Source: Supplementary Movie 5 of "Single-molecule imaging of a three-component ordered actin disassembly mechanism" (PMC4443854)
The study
The authors use purified proteins and multi-wavelength TIRF microscopy (no cells) to test how mammalian Cofilin-1 (Cof1), Coronin-1B (Cor1B) and AIP1, alone and together, act on single actin filaments.

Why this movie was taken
It follows labelled AIP1 on filaments in two conditions. Filaments of rabbit muscle actin (10% Oregon-green labelled, green; 0.5% biotinylated) were assembled first and tethered to a coated coverslip; proteins were then flowed in. Blue is AIP1-SNAP647, kept low (5 nM) so that single molecules could be seen; red is Cy3-Cof1. About 30% of the AIP1 and Cof1 molecules carry dye. Cor1B is unlabelled and cannot be seen. The movie opens with a title card: left panel, AIP1-SNAP647 only; right panel, AIP1-SNAP647, Cy3-Cof1 and Cor1B. In the last frame the left panel is black, so the two panels may not run for the same time. Scale bar 10 µm. The printed clock ends at 17:06, probably min:s (format not stated); the frame interval is not given.

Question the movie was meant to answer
Does AIP1 appear on actin filaments in each condition, where and when relative to Cof1, and does anything happen to the filament afterwards?

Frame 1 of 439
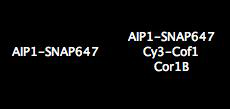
The system is a minimal actin-disassembly machine: preassembled muscle actin filaments tethered to glass, meeting three purified proteins that cells use to turn over actin networks. From other work, Cofilin-1 binds cooperatively along filament sides, preferring ADP-actin, and changes the helical twist; filaments tend to break near boundaries between decorated and bare stretches, while fully decorated ones can be fairly stable. Coronin-1B binds filament sides too, and coronins have been reported to promote or hinder cofilin loading depending on isoform and nucleotide state. AIP1, a double β-propeller WD-repeat protein, binds bare actin weakly but engages cofilin-decorated actin and speeds its severing.

The comparison asks whether AIP1 can find filaments alone or needs partners to prepare a site. If it needs them, AIP1 should land where Cof1 has already accumulated, and a break may follow. Because Cor1B is unlabelled, and added together with Cof1, this pair of conditions cannot separate their contributions. With only about 30% of AIP1 and Cof1 labelled, a missing signal does not prove a missing molecule.

No filaments are visible yet: this is the title card naming AIP1 alone beside AIP1 with Cof1 and Cor1B, so binding and filament integrity cannot be judged.

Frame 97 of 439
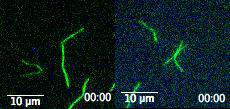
Both conditions start from intact, largely bare actin. At 00:00 the filaments run as unbroken lines, the longest in the AIP1-only field about 19 µm, or roughly 7,000 subunits at the known ~370 per µm. Sparse biotinylated subunits probably pin each filament at a few points, which would explain straight runs meeting at bends. Those bends could be mechanically strained, but none has broken.

In the three-protein field, two or more filaments probably lie across or alongside one another, giving a Y shape with a brighter shared stretch. Arp2/3 complex is not among the listed proteins, so this is unlikely to be a true branch.

Cof1 has not visibly accumulated on any filament, and AIP1 forms no clear spots along them. The AIP1-channel haze there covers glass and actin alike, so it reflects free dye-labelled protein or display scaling, not binding. This is the baseline for judging later loading and breakage.

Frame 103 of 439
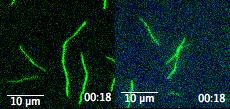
Actin filaments in both conditions are behaving as loosely tethered polymers, and many are lengthening, with no sign yet of disassembly. In the AIP1-only field, the long filament goes from about 19 to 23 µm in 18 s, and a neighbour pushes its free end forward. Residual actin monomers probably add to the ends, but that rate would need about 70 subunits per second, so loose ends settling into the thin TIRF layer may contribute.

The sharp baseline bends relax into smooth, shifting curves, so they were less fixed and strained than I suggested. The V-shaped pair crosses, then separates into two filaments, which points to overlap coming undone rather than severing. The Y in the three-protein field also changes its angles, supporting overlap.

AIP1 shows only a faint, intermittent spot away from actin in the AIP1-only field, probably on the glass. Neither AIP1 nor Cof1 visibly accumulates on filaments.

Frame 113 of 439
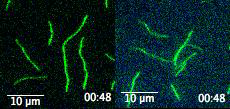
Actin filaments are still arriving and rearranging on the tethers, not being taken apart. In the AIP1-only field, the long filament stays near 23 µm and its neighbour near 14 µm, but each slides along its own contour, one end advancing as the other retreats. This suggests slippage through a few loose attachments, and it weakens my earlier reading of steady end growth.

A roughly 6–7 µm filament appears there between 00:42 and 00:48. Growth would need about 400 subunits per second, so it most likely settled from solution into the TIRF layer.

In the three-protein field, the overlapping filaments draw together into one thick line by 00:27, then splay apart. Another long, faint filament joins them from 00:33. The short piece below was already separate before the splaying, so its gap is not a cut. Neither Cof1 nor AIP1 visibly decorates actin, so these extra filaments cannot be credited to severing.

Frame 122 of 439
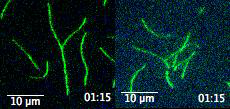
The AIP1-only field is now exchanging its solution: between 00:48 and 01:15 the haze of free labelled actin falls by about a third while AIP1-channel haze begins to rise, so AIP1 is probably only now reaching these filaments. In the three-protein field free Cof1 shows no rise at all, so its missing enrichment on actin reflects Cof1 not having arrived, not a failure to bind.

Until then, thermal motion and loose tethering dominate. In the AIP1-only field, the filament that appeared as a 6–7 µm piece shows at least 11 µm by 00:54 and extends out of view, so that piece was only the part then lying within the TIRF layer. Its end meets the long filament's bend between 01:06 and 01:12, making a Y by contact rather than branching. The long filament remains near 23 µm. A neighbouring filament curls into a hook without breaking, showing that bending alone has not severed it.

In the three-protein field, the overlapping filaments open into a loop, then splay into several strands, while the short piece below swings toward them. Crowding makes individual ends hard to follow, but with Cof1 not yet detectable a cofilin-driven cut is unlikely.

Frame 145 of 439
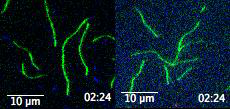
Contacts between tethered actin filaments come apart while the filaments survive, and Cof1 is just arriving. In the AIP1-only field, the Y loosens from about 01:27, and by 01:48 the upper filament has swung clear with a free end. The long filament it touched still measures about 23 µm, which supports end-to-side contact rather than a branch or a cut. The curled neighbour flexes without breaking.

AIP1 there sits on actin near two filament ends at 02:12, but this is gone by 02:24, when its clearest spots lie off actin. That fits chance overlap, glass sticking or very short-lived weak binding, and nothing breaks there.

In the three-protein field, the tangle resolves into separate strands. The short lower-right piece only appears to leave the crowd, as it was already distinguishable at 01:15; its visible length varies between roughly 3.5 and 5.5 µm, probably as it moves through the TIRF layer. Free Cof1, flat until then, begins to rise between glass and filaments after about 02:00, while the haze of free labelled actin falls. The proteins have therefore probably just been exchanged in. Cof1 on filaments lifts barely above its baseline by 02:24, so no decorated site is yet distinct, and the intact filaments so far say nothing about resistance to Cof1.

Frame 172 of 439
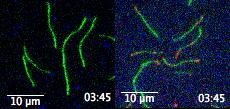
Cof1 is now loading onto actin in the three-protein field, and the first likely severing follows. Cof1 on filaments rises steadily from about 02:20, as free Cof1 rises around them, and by 02:51–02:57 it forms distinct patches at filament ends. By 03:45 patches lie on most filaments, often near one end. This uneven pattern fits cooperative growth from a few sites, perhaps favoured on older, ADP-rich actin; Cor1B could help, but it is unseen.

The wavy central filament, continuous at 03:30, has a gap of about 1 µm at 03:45, roughly a minute and a half after Cof1 began to arrive. Cof1 lies close to both new ends, and the left part has straightened, as expected when a bent polymer is cut. Just below, the filament entering from the lower left may have lost its far portion, but that stretch had been fading in and out and could be a second, overlapping filament, so a break there is less certain.

AIP1 cannot be distinguished from haze at the gap, so Cof1 alone, or unlabelled AIP1, could be responsible. With AIP1 alone, filaments stay intact: the long one remains near 23 µm, the hooked one straightens, and AIP1 spots lie mostly off actin.

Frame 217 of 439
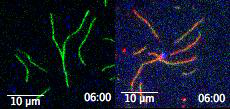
Cof1 now coats most actin in the three-protein field, distinct AIP1 appears on that coat, and a clearer cut follows. Cof1 patches spread and merge from about 04:30, making decoration nearly continuous by 05:36, as expected if bound cofilin promotes binding beside it. The left central filament, unbroken and Cof1-decorated at 05:15, has split mid-length by 05:36; by 06:00 its pieces lie more than 1 µm apart and have turned relative to each other, which fits severing better than fading.

The first lasting AIP1 signals come only after Cof1 loading: one stays at the bend of the filament curving in from the lower left from about 05:12 to 05:33, others at the lower end of the upper right filament and at the tip of a short lower piece. The bend has not opened by 06:00. A bright cluster then lands where filaments meet at 05:57; it could be several AIP1 molecules or an aggregate. A weaker signal may sit at the new cut end, but nothing clear precedes that break. The ends of the 03:45 gap later touch and part again, so that cut remains only likely.

With AIP1 alone, filaments persist even where AIP1 overlaps one for about 45 s (05:03–05:48), and a neighbour again merely leans against the long one.

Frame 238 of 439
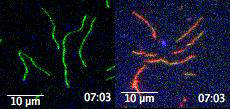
Cof1-coated filaments now behave as if weakened, opening and closing at fixed points, but no new cut is secure. In the three-protein field, the filament curving in from the lower left opens at its bend between about 06:06 and 06:21, with the central piece projecting past it. From about 06:24 the two ends meet again and the curve looks nearly continuous through 07:03. A cut whose tethered pieces swing back is possible, but so are two filaments that only touch or overlap there. AIP1 had rested at this bend earlier, at 05:12–05:33, yet none stands out when it opens, so the link is weak.

The second upper right filament likewise has offset halves around 06:12–06:36, lines up from 06:42 and shows a gap again at 07:03, which also leaves a cut only possible. The pieces separated at 05:36 swing back nearly end to end, without clear rejoining.

The AIP1 cluster leaves the crossing by 06:12, beside a Cof1 spot, then sits off actin almost motionless from 06:21. It was therefore probably an aggregate that stuck to the glass, and is weak evidence for recruitment.

With AIP1 alone, the Y separates again and its filaments stay whole.

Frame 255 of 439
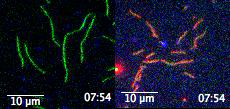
Disassembly speeds up in the three-protein field, where Cof1-coated actin breaks at several places within about 20 s. The second upper right filament parts first, at 07:33. The upper left filament thins at 07:33–07:36 and is open by 07:39. The uppermost right filament gaps from 07:42 to 07:51, and the lower-left bend parts at about 07:45. By 07:54 gaps of roughly 2 µm separate upper left pieces about 4–5 µm long, and this time ends move apart instead of realigning. The two middle left pieces that had swung end to end also kink and come apart again, which is not a fresh cut. Cof1 remains on the fragments, so this looks like severing rather than Cof1 loss. Unlabelled AIP1 probably contributes, but a shared mechanical disturbance or light damage could also explain the clustering in time. A large Cof1 aggregate lands only at 07:45, after the first breaks.

AIP1 signal marks ends rather than the new gaps: it sits at the lower end of the uppermost right filament from 07:36 and at the lower side of the parted bend from about 07:42. The bright cluster stays put on the glass. With AIP1 alone, a spot touching actin from about 07:45 leads to no break, and the V-shaped pair simply separates.

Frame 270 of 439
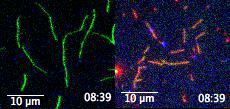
The Cof1-decorated network is now falling into independently moving fragments, and AIP1 collects on several of them, mostly at ends. Pieces flanking the upper-left break meet again, bridged by Cof1-bearing material, from 07:57 to 08:06, then part and pivot separately, supporting a real cut. The kinked filament on the right parts near its bend between 08:00 and 08:18, probably another severing event. The outermost upper-left and lower-right pieces look shorter, through end loss, further cutting or tilting out of the TIRF layer. The two central pieces become one line of about 11 µm, shorter than their combined span before, so overlap is likelier than annealing.

AIP1 stays about half a minute at the parted end of the lower-left filament (until about 08:18) and at the lower end of the upper right fragment (07:48–08:15). It then sits at the central filament's right tip from 08:15. Such dwelling at ends fits AIP1 remaining on Cof1-coated ends after a cut, though end polarity is unknown. By 08:39 a distinct spot also appears mid-way along the decorated upper-left fragment, a place to watch for a cut. None of these sites has yet broken.

With AIP1 alone, established filaments remain whole, two bright AIP1 spots at 08:09 lie off actin, and additional filaments drift in.

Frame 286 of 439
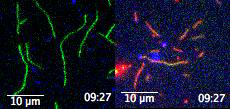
Cof1-decorated actin is being reduced to ever shorter pieces in the three-protein field. By 08:48 the upper part of the lower-left filament has divided into two pieces about 2–3 µm long, probably by severing at its bend. One lines up with the central filament's left end, making about 13 µm of apparently continuous actin from 08:54 to 09:12. At 09:15 it swings away.

AIP1 signal is faint near that joint from 09:06 to 09:12, becomes strong at 09:15 as the piece comes off, and stays with the piece until 09:27. AIP1 thus arrives within seconds of the separation, which could mean AIP1-assisted severing. The same line had formed from two pieces only 20 s before, so undone contact or weak annealing is likelier. A larger AIP1 signal beside the central filament at 09:27 could be an aggregate.

Elsewhere AIP1 dwells without a cut. The spot along the upper-left fragment stays about 15 s and is gone by 08:57, through unbinding or bleaching, and the fragment keeps its length near 6 µm. The AIP1 at the central filament's right tip lasts until 08:51, about 36 s in all, and that filament also stays whole there.

With AIP1 alone, an end-associated spot at 09:12 is gone by 09:18, and filaments merely touch or drift in.

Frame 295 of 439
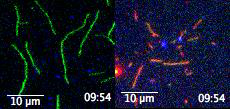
AIP1 now dwells on Cof1-coated actin at one site while the fragments keep getting smaller. In the three-protein field, AIP1 signal appears by 09:42 on the inner upper-right fragment, which was about 3–4 µm long, and remains near its lower end at 09:54. By then a faint actin-Cof1 stretch lies beyond the spot. AIP1 thus arrives before a possible cut here, but movement of a neighbouring piece could give the same picture.

The short piece at the central filament's left end lines up with it again at 09:30, then lies clearly apart from 09:36, which favours loose contact over annealing. The large AIP1 signal beside that filament at 09:27 vanishes within 3 s, as expected of a passing aggregate. The separate spot on the small piece, which had stayed about 12 s, is gone at the same time. The central filament develops an offset about 3 µm from its left end by 09:45, either a new break or the earlier overlap coming undone.

With AIP1 alone, filaments bend, straighten and stay whole; AIP1 beside a short filament at 09:45 is gone by 09:48.

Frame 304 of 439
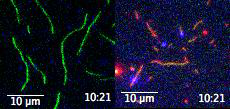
AIP1 now visibly accumulates on actin that Cof1 already coats. In the three-protein field, a broad AIP1 signal appears on the lower part of the roughly 6 µm lower-left fragment by 10:00 and stays through 10:21. Its width suggests several molecules or an aggregate. The fragment hardly moves, so glass sticking is possible, and no break appears there yet.

At the inner upper-right site, AIP1 keeps to the lower end of a short fragment and shifts by about 1 µm, while the glass-bound cluster stays put, favouring attachment to actin. The stretch I placed beyond this spot does not persist clearly, so my possible cut remains unproven.

The central filament's two parts separate slightly at 10:00–10:03, then meet again, with brief AIP1 signal at their junction at 10:18. Contact or overlap explains this better than stable annealing.

With AIP1 alone, signals on actin at 10:12 and 10:21 are faint and local, and the established filaments bend without breaking.

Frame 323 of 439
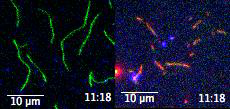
AIP1-bearing, Cof1-coated actin bends at the site where AIP1 has gathered, but it has not been seen to break there. In the three-protein field, the lower-left fragment keeps its broad AIP1 signal for over a minute. It is nearly straight at 10:21 and has bent sharply at that signal by 11:00. At 11:18 Cof1-coated actin still continues on both sides of the signal: about 4 µm above and a stub of roughly 1.5–2 µm below, so little of the original 6 µm is missing. A kink at the AIP1 site could mean that AIP1 with Cof1 makes the filament locally more flexible, as an incipient cut would. A sticky aggregate holding one point of a moving filament would give the same shape. More than a minute of AIP1 without a visible cut also shows that this signal does not force rapid severing.

The inner upper-right AIP1 spot moves up to about 3 µm and by 11:18 has no detectable actin or Cof1 beside it. AIP1 may remain on a tiny remnant, or have been released as its fragment disassembled or left.

The central filament's roughly 3 and 6.5 µm parts repeatedly separate and pivot, so they are distinct filaments.

With AIP1 alone, brief AIP1 signals on actin near 11:09 and 11:18 are not followed by a break so far.

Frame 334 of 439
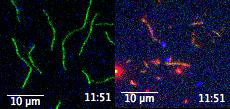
The lower-left fragment now breaks, about 1–1.5 µm from the centre of its AIP1 cluster rather than at it. At 11:24, about 4 µm of Cof1-coated actin runs upward from the cluster and a short stub points below it. At 11:30 only a short remnant remains on the upper side, while a new piece of roughly 2 µm lies about 2 µm away, where the fragment's far end had been. The pieces roughly account for the parent, so severing fits better than tilting out of the TIRF layer. AIP1 had been on this fragment for about 90 s, so the order suits AIP1-assisted severing, but the offset and a possible aggregate keep it uncertain. Unlabelled AIP1 at the break itself would be invisible. The upper remnant then shrinks and separates from the cluster by 11:45, while the lower stub still carries Cof1 and AIP1. At 11:51 the AIP1 signal is gone but a Cof1-bearing spot remains there. So sudden a loss suggests release of a complex or aggregate rather than bleaching of many dyes.

The mobile AIP1 spot passes the glass-bound cluster and reaches the central filament's left end by 11:51. It moves without a visible filament, so it is probably an aggregate, weakening my earlier case for actin attachment.

With AIP1 alone, filaments flex and cross but stay whole.

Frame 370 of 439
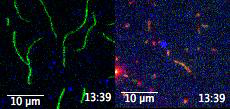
The three-protein field is approaching the end of disassembly: Cof1-coated actin is now mostly remnants 1–3 µm long, one longer filament survives, and detectable filament length has fallen by about 40% since 09:30. The upper-left fragment, about 7 µm at 11:51, is kinked and shorter by 12:09, then lies as two pieces from about 12:39, probably after severing near the kink. The pieces left of the central filament and at upper right shrink or vanish by 13:39, through further cutting, end loss or escape from the tethers and TIRF layer.

The central filament keeps about 6 µm while swinging downward and bending. It still carries both actin and Cof1 signal, so bleaching alone cannot explain the losses elsewhere, and coating alone has not broken it. The mobile AIP1 spot at its left end is gone by 12:09 without a clear cut. AIP1 signal also rests on the short decorated pieces to its left for nearly a minute, from about 12:00 to 12:54, before these dwindle. This fits AIP1 lingering on small Cof1-coated remnants, but no cut is resolved there, and AIP1 does not mark the kink of the upper-left fragment.

With AIP1 alone, the crossing filament at left stays near 15 µm, and AIP1 touching a lower filament at 13:21 causes no break.

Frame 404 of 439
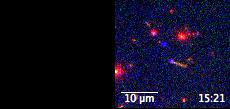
AIP1 now holds onto the surviving Cof1-coated filament in the three-protein field. It is absent from the filament's left end through 14:30, arrives abruptly by 14:36 and is still there at 15:21. It shifts by about 1 µm together with that end while the glass-bound cluster stays put, which favours attachment to decorated actin, although a sticky aggregate remains possible. The filament stays at roughly 5 µm, with no clear cut, so AIP1 binding has not brought rapid severing here. AIP1 also lies near the end of the upper-left fragment at 14:12, and a shorter remnant is left by 14:30, possibly after a cut. The larger Cof1 spots arriving are probably aggregates.

With AIP1 alone, weak AIP1 signal stays at or near the long filament's upper bend from about 13:57 to 15:03, so my description of AIP1 there as only fleeting was too strong. That actin does not break. Over the whole recording, however, AIP1 spots in this field fall on actin no more often than randomly placed spots would, so one long overlap is not evidence of specific binding. The panel is black by 15:21 because its recording ended, not because filaments disassembled.

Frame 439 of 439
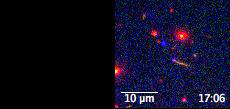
Disassembly has nearly stalled in the three-protein field, where the last sizeable Cof1-coated filament stays about 4.5 µm long from 15:21 to 17:06. AIP1 remains at its left end, now for more than two minutes, and follows that end as the filament pivots. Its signal varies in brightness but never leaves. This strengthens the case for attachment to decorated actin, while showing that AIP1 at an end need not cause a rapid cut; a tip may offer little filament to sever. The 1–2 µm remnants around it turn, appear and vanish, so they are barely tethered.

Overall, Cof1 loads first, distinct AIP1 signal follows on coated actin, and filaments fragment, whereas actin with AIP1 alone stayed whole while recorded. That order fits Cof1 preparing sites for AIP1. Yet few breaks occurred at visible AIP1, most AIP1 is undyed, and without a Cof1–Cor1B condition lacking AIP1, the movie cannot assign the severing to AIP1.

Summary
Purified actin filaments lie loosely tethered to glass, where they flex, slide and cross while regulatory proteins act on them. From other work, cofilin binds cooperatively and twists filaments, weakening them near decoration boundaries (PMC7961102), and AIP1 speeds severing of cofilin-coated actin (PMC10638096).

The clock does not start at protein addition. Free labelled actin fades and AIP1 haze rises from about 00:45 in the AIP1-only field; free Cof1 rises only after about 02:00 in the three-protein field. With AIP1 alone, established filaments bent and changed contacts but showed no convincing break before the recording ended, by 15:21. With Cof1, Cor1B and AIP1, Cof1 built up on filaments from about 02:20, formed end patches by 02:57 and coated most actin by 05:36. A likely cut came at 03:45 and a clearer one at 05:36. Breakage sped up at 07:33–07:51, and fragments of 1–3 µm predominated by 13:39. Cof1 remained on many pieces, so losing the coat did not cause their separation. Some losses may be fragments leaving the tethers or TIRF layer. AIP1 dwelled on decorated actin from about 05:12. One filament of roughly 4.5 µm survived to 17:06 with AIP1 at its end.

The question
Partly answered. With AIP1 alone, AIP1 spots fell on actin no more often than chance predicts, and no break followed even long overlaps (05:03–05:48, 13:57–15:03). In the three-protein field, Cof1 loaded first (frames 145–217). AIP1 then appeared on coated actin, where about nine in ten of its distinct spots lay, some four times more than chance; the bright cluster stuck to glass is excluded. The lasting ones sat mostly at ends and sometimes along fragments (frames 201–208, 251–275, 282–286, 296–333, 389–439).

Filaments fragmented, but mostly without visible AIP1. The lower-left fragment is the best candidate for AIP1 before a break: it bent at its AIP1 and broke at 11:30, about 90 s after AIP1 arrived, but 1–1.5 µm from the signal's centre, and an aggregate remains possible. Frame 439 shows AIP1 without a prompt cut. Undyed AIP1 and unseen Cor1B leave causation unresolved here. In a companion movie with unlabelled partners, Cof1 plus Cor1B coated filaments that stayed whole to about five minutes, whereas adding AIP1 broke them within about 100 s, which supports a role for AIP1. Different background haze limits comparison of weak binding.

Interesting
AIP1 stayed at one end of the surviving filament from 14:36 to 17:06 and moved with it, and earlier signals also lingered at ends. It may bind or cap a Cof1-decorated barbed end: in another movie of this study AIP1 stays more than five minutes at a severed barbed end. I am moderately sure of attachment, but this end's polarity is unknown. Marking polarity, supplying fresh monomers and counting bleaching steps would test capping and exclude an aggregate.

Several filaments broke within about 20 s, at 07:33–07:51, after opening and closing at some of the same points earlier. A critical Cof1 density could explain this, but so could flow or light damage. My confidence in a shared cause is low. Varying illumination and flow, and timing many breaks against local Cof1 density, would separate these.

Early Cof1 patches often lay near one end. Older, ADP-rich actin may load first. I am fairly sure of the patchiness, much less of its cause. Two-colour filaments with segments of known age, with and without Cor1B, would test this.

